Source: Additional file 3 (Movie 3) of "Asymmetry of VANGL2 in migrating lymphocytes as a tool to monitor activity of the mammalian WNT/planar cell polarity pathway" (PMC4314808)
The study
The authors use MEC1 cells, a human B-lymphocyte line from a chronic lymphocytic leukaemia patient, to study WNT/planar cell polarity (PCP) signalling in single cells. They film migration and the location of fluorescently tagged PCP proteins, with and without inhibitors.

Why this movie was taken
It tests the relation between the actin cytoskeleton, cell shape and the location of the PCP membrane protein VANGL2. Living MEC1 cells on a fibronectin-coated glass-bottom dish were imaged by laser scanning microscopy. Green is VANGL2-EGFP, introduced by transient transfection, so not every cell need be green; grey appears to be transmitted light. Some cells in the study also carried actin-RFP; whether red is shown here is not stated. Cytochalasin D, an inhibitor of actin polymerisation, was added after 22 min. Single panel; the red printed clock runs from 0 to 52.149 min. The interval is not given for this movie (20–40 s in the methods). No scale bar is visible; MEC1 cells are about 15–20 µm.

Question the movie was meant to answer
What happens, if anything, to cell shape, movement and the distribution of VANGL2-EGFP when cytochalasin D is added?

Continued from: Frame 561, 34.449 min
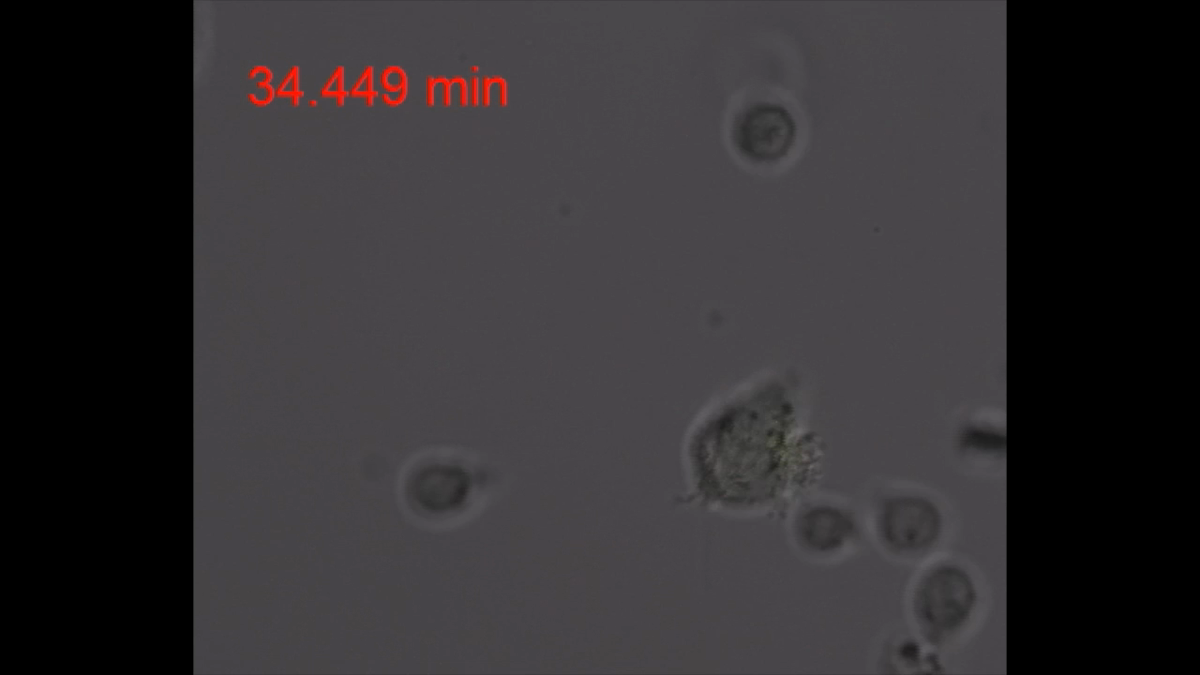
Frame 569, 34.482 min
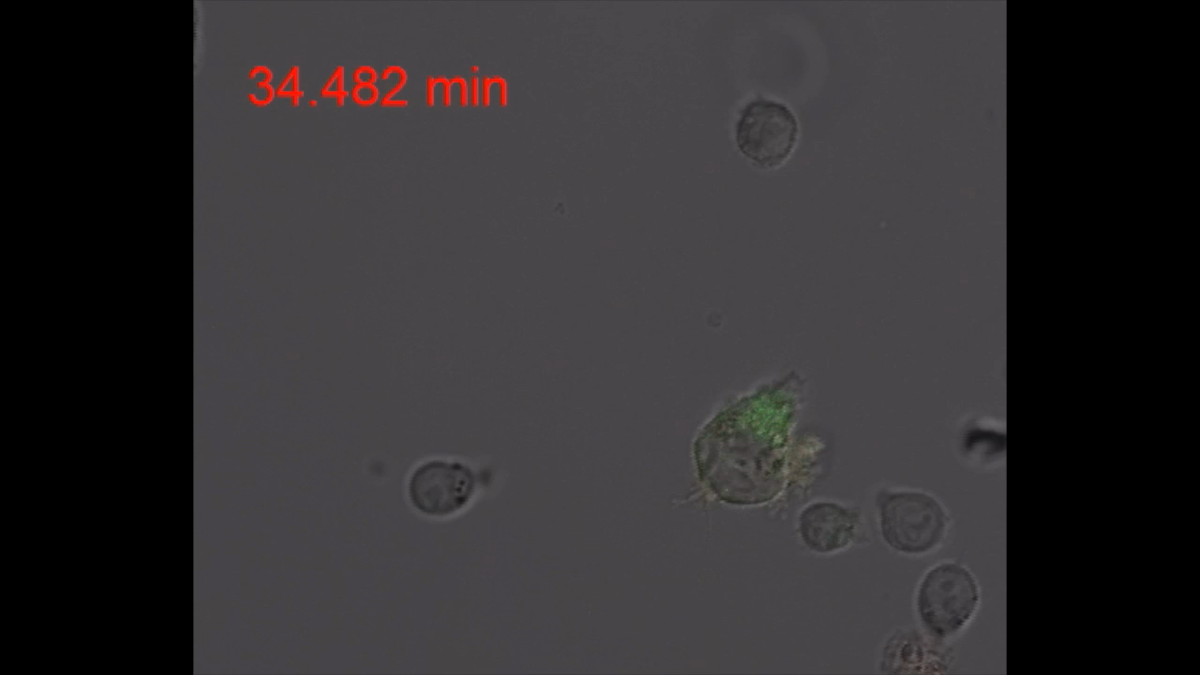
The VANGL2-EGFP cell has not changed its polarity: VANGL2 reappears at the same pole within 2 s, as every cell sharpens together. That is far too fast for new protein to be made and sorted there, so it confirms that the preceding loss was defocus. The patch even comes back about half as bright again as just before the blur, so at least part of the gradual dimming since the drug was also focus. More than 12 min into cytochalasin D, the asymmetry still stands.

The sharper view also shows where VANGL2 sits. It fills a grainy zone between the tapered pole and a clear, VANGL2-poor area about half the cell's width, probably the nucleus; the large oval structure lies inside this area and may be a nucleolus or a nuclear lobe. Part of the VANGL2 pool may therefore be in vesicles or other internal membranes, with the nucleus helping to exclude it from the opposite side; folded plasma membrane could look similar. Knobbly fan remnants and a few short spikes at the far margin remain, so the drug has not erased all surface projections.

The small neighbour again shows faint granular VANGL2-channel signal, still compatible with dim expression or autofluorescence.

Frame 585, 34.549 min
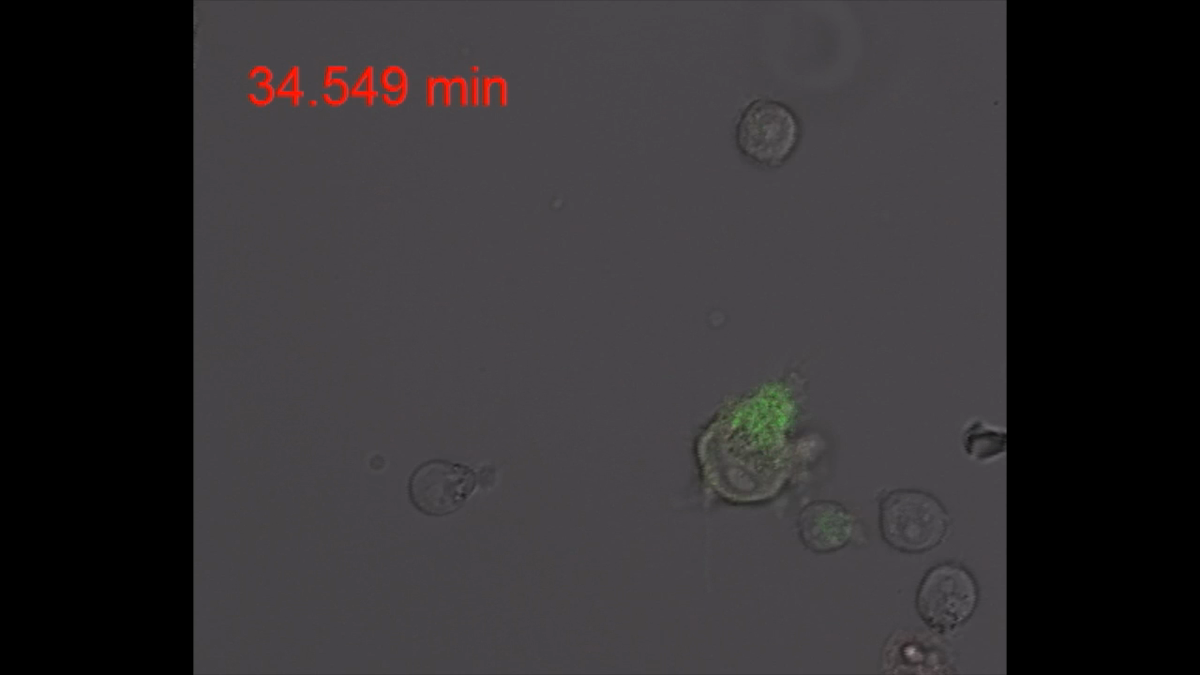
The VANGL2-EGFP cell does not visibly change its shape or polarity in these 4 s. The focal plane is shifting, so the stronger VANGL2 signal, up about 1.4-fold, means a better view of the same pool rather than new accumulation.

The shift works as an optical section. The fan remnants blur into a bright spot with a dark rim, much as the newcomer looked while it was still settling from above, so the plane has probably moved down toward the glass. There VANGL2 is brightest, in the tapered pole, still stopping near the probable nucleus, with dark granules, perhaps vesicles or vacuoles, in view between them at 34.516 min, and fine fibres at the pole's tip come into view. The fan remnants thus probably stand higher, while much of VANGL2 lies low in the cell. The asymmetry is not confined to one plane, and folding of the remnants is unlikely to explain it. An internal membrane pool remains plausible, though folded membrane on the underside is possible.

The small neighbour's VANGL2-channel signal also strengthens, granular and off-centre, while most nearby cells show none. Dim VANGL2-EGFP expression is now likelier than autofluorescence.

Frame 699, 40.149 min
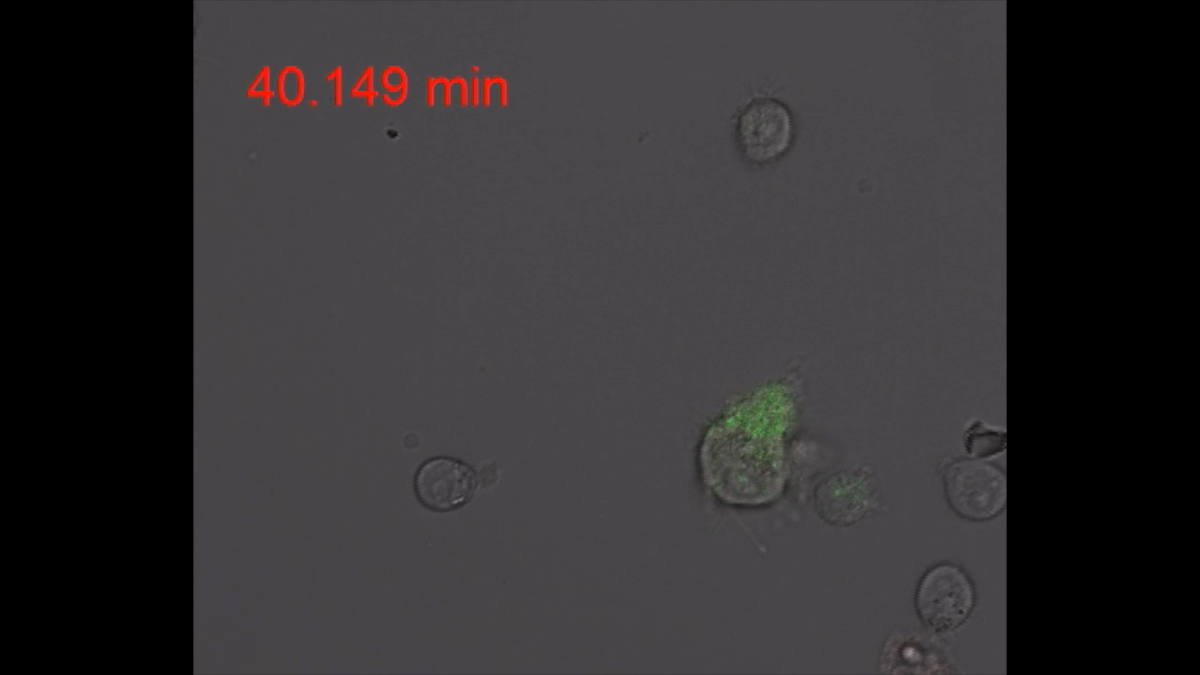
About 18 min into cytochalasin D, the VANGL2-EGFP cell remains arrested and polarised. It builds no broad front, yet keeps its tapered shape with VANGL2 concentrated in the same pole. The patch holds its brightness, extent and position almost unchanged for more than 5 min, with weak grains below it, now that focus is steady. VANGL2 is therefore neither dispersing nor being lost at this stage. The asymmetry outlasts motility, perhaps held by stable actin, microtubules or the packing of internal membranes around the nucleus; the movie cannot separate these.

The round untransfected neighbour drifts about one body width away without forming a front, while the small, probably dim expresser shifts a shorter way in a similar direction. This supports passive displacement of weakly attached cells. The knobbed and tail-anchored cells barely move. Short spikes on the isolated round cell and the dim expresser probably survive the drug rather than growing anew. The earlier long thread fades from view, and from about 38 min a second, bulb-tipped thread appears opposite the VANGL2 pole, reaching about a third of the cell's length. It may be a retraction fibre or membrane tether swinging into focus rather than new outgrowth.

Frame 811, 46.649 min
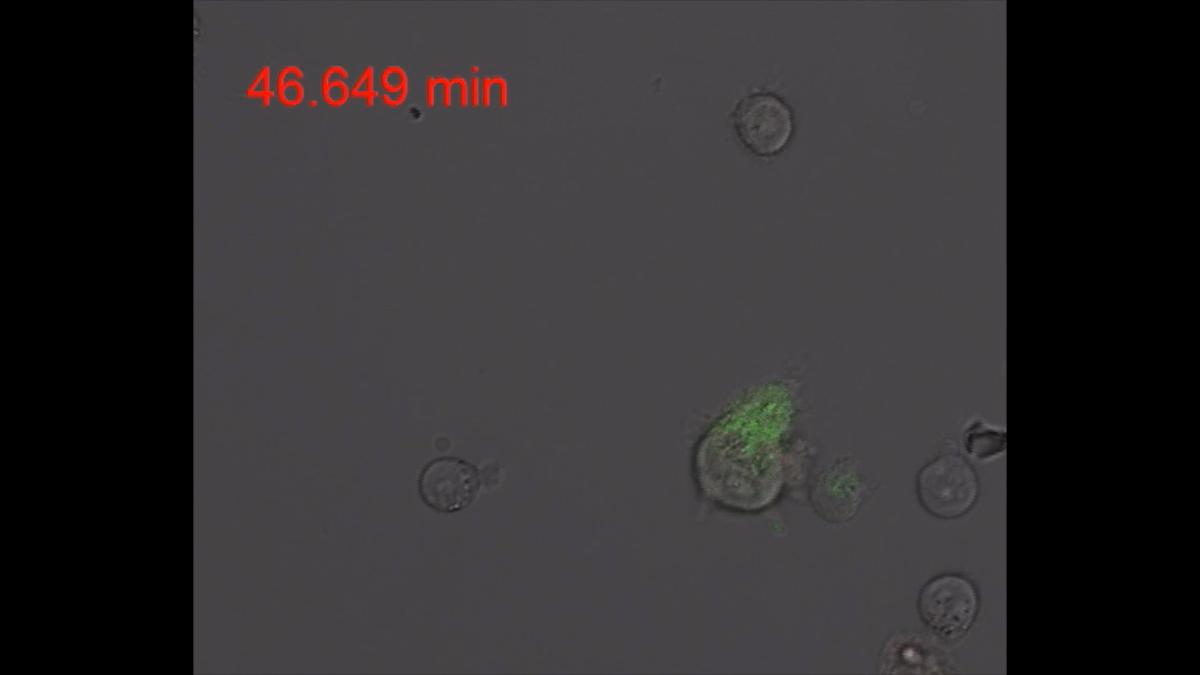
About 25 min into cytochalasin D, the VANGL2-EGFP cell is still arrested and polarised. VANGL2 keeps to the same tapered pole, with no loss of signal, and the pole becomes slightly blunter; a grainy band runs from it toward the probable nucleus. The knobbly fan remnants come back into focus with faint second signal but do not regrow, so the lost front has not been rebuilt.

The clearest change is the thread opposite the VANGL2 pole. It pivots sideways and stays extended until about 43 min, after which only a short piece near the cell is in view. Its bulbous tip carries VANGL2-channel signal from about 41 min, more strongly after 42.6 min and again at 46.6 min. This favours a flexible membrane tether or retraction fibre that has lost its hold, over a drifting fibre, and suggests that a little VANGL2 lies outside the main pool.

In the dim expresser, the signal becomes more compact and stays off-centre, though focus may contribute. The round neighbour drifts back by about half a body width without forming a front, as a loosely attached cell would. The knobbed and anchored cells barely move.

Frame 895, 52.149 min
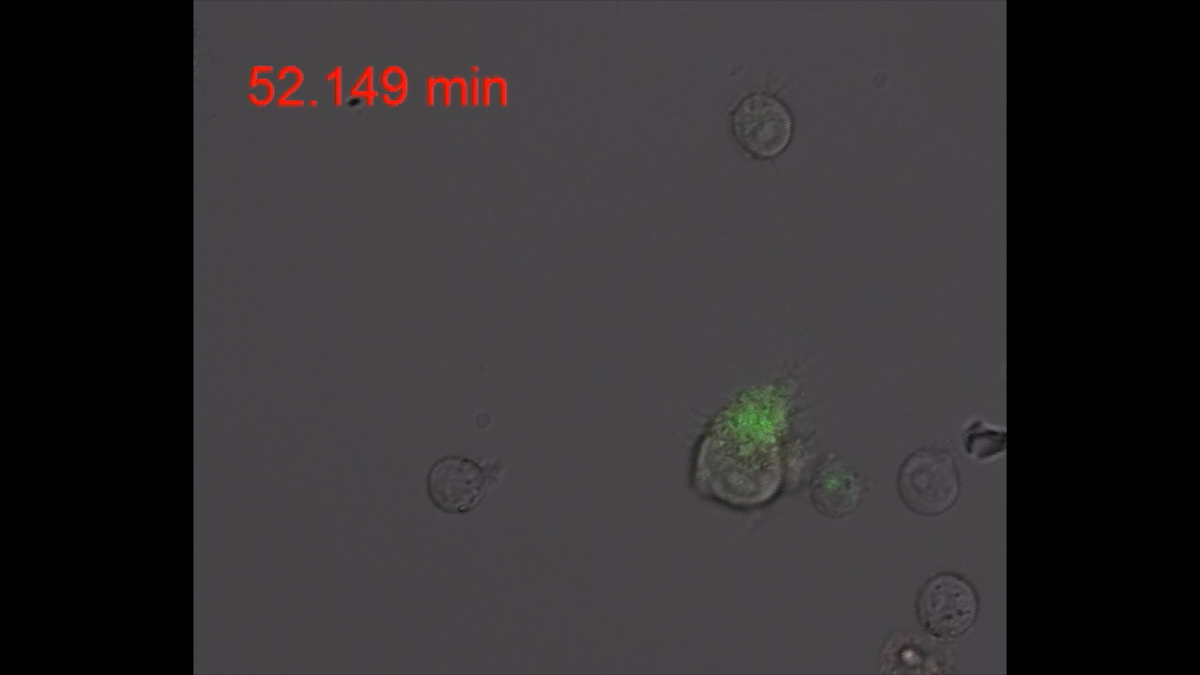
About 30 min into cytochalasin D, the VANGL2-EGFP cell is still arrested and polarised. VANGL2 holds the same tapered pole, but from about 48 min it condenses there: the bright core shrinks by about 30% and its peak rises by about 30%, while the total signal rises by less than a tenth. Scattered grains remain below it. The dim expresser's off-centre spot also tightens. Internal membranes may be clustering in both cells; overall sharpness hardly changes, though a small focus shift could contribute. Fine spikes still fringe the pole, and the fan remnants do not regrow.

The thread briefly reappears as a short, bulb-tipped process at 47.6–48.6 min, then dwindles to a stub, so it was probably a flexible remnant still attached to the cell.

The round neighbour swells its small knob into a smooth lobe from about 47 min and loses it by about 50 min, perhaps a bleb driven by remaining cortical contraction, and drifts about a third of its width without forming a front. The knobbed and anchored cells barely move. In this movie, then, actin growth appears necessary for broad protrusion and crawling, but not for keeping VANGL2 asymmetric over half an hour. One bright cell cannot exclude anchoring by residual actin or show whether new asymmetry could form.

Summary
MEC1 cells crawl by pushing out an actin-driven front while contraction draws in a narrower rear. Before drug, neighbours carry spiky fronts and trailing knobs, and the fastest cell nearly leaves the field by 12.5 min. The one bright VANGL2-EGFP cell remodels its front repeatedly. From about 2.5 min VANGL2 sits in its trailing pole, and it stays there through turns and rear retraction. After about 15.5 min the cell reverses: its old front withdraws and a new fan grows beside the patch, so front and VANGL2 no longer lie at opposite ends.

After cytochalasin D at 22 min, the fan shrinks to knobbly remnants by 23.4 min. Neighbours lose their fingers and crawling stops; later displacements look passive. By 52.149 min the untransfected cells are mostly round, while the bright cell stays tapered with VANGL2 at the same pole. VANGL2 signal sinks from about 9 min, before drug, but recovers to its starting level once focus is reset near 34.5 min, so most of that decline was focus. Filament growth thus appears to power protrusion and crawling, while something longer-lived, not identified here, holds VANGL2 in place.

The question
The movie answers partly. For shape and movement the answer is fairly clear: fans and broad fronts collapse within minutes, most cells round up and active crawling stops (compare 10.000 with 26.882 and 52.149 min). For VANGL2-EGFP, asymmetry persists for about 30 min (26.882, 34.549 and 52.149 min), with no net loss of signal between the start and the end. The patch looks wider just after the drug and condenses from about 48 min; focus makes the first uncertain, the second less so.

The evidence rests on one bright cell and one dim one, without a vehicle control or a clear measure of remaining actin. The bright cell also kept its taper, so the movie cannot fully separate VANGL2 location from shape. It shows maintenance, not formation. The difference matters: in suspended human T cells, latrunculin given before chemokine almost abolished the forming of uropod caps of flotillin-2 and PSGL-1 (PMC3131241).

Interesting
1. VANGL2 kept its place while the cell reversed and the front moved beside it (about 15.5–19.5 min). The patch may follow a slower internal axis than the protrusions do. Moderately sure of the mismatch, unsure of the cause. Test: film VANGL2 with centrosome and nuclear markers while turning cells with a chemokine gradient.

2. VANGL2 is grainy, fills the space between the probable nucleus and the tapered pole (34.482–34.549 min), and condenses there late under drug (48–52 min). Much of it may be in vesicles or the Golgi rather than at the surface, perhaps because of overexpression; in other mammalian cells VANGL2 leaves the trans-Golgi network through Arfrp1 and AP-1 (PMC3539332). Moderately sure of the pattern, unsure of the compartment. Test: surface-label an extracellular tag, co-image Golgi and endosome markers, tag endogenous VANGL2, and depolymerise microtubules.

3. Fine spikes are visible on the bright cell and an isolated round cell at 52.149 min, despite the drug. On the bright cell, fibres at the pole's tip came into view as the focus moved, probably toward the glass, which suggests retraction fibres; stable microvilli, or new growth if the block is incomplete, remain possible. Low confidence in which. Test: phalloidin staining, electron microscopy, a dose series and drug washout.

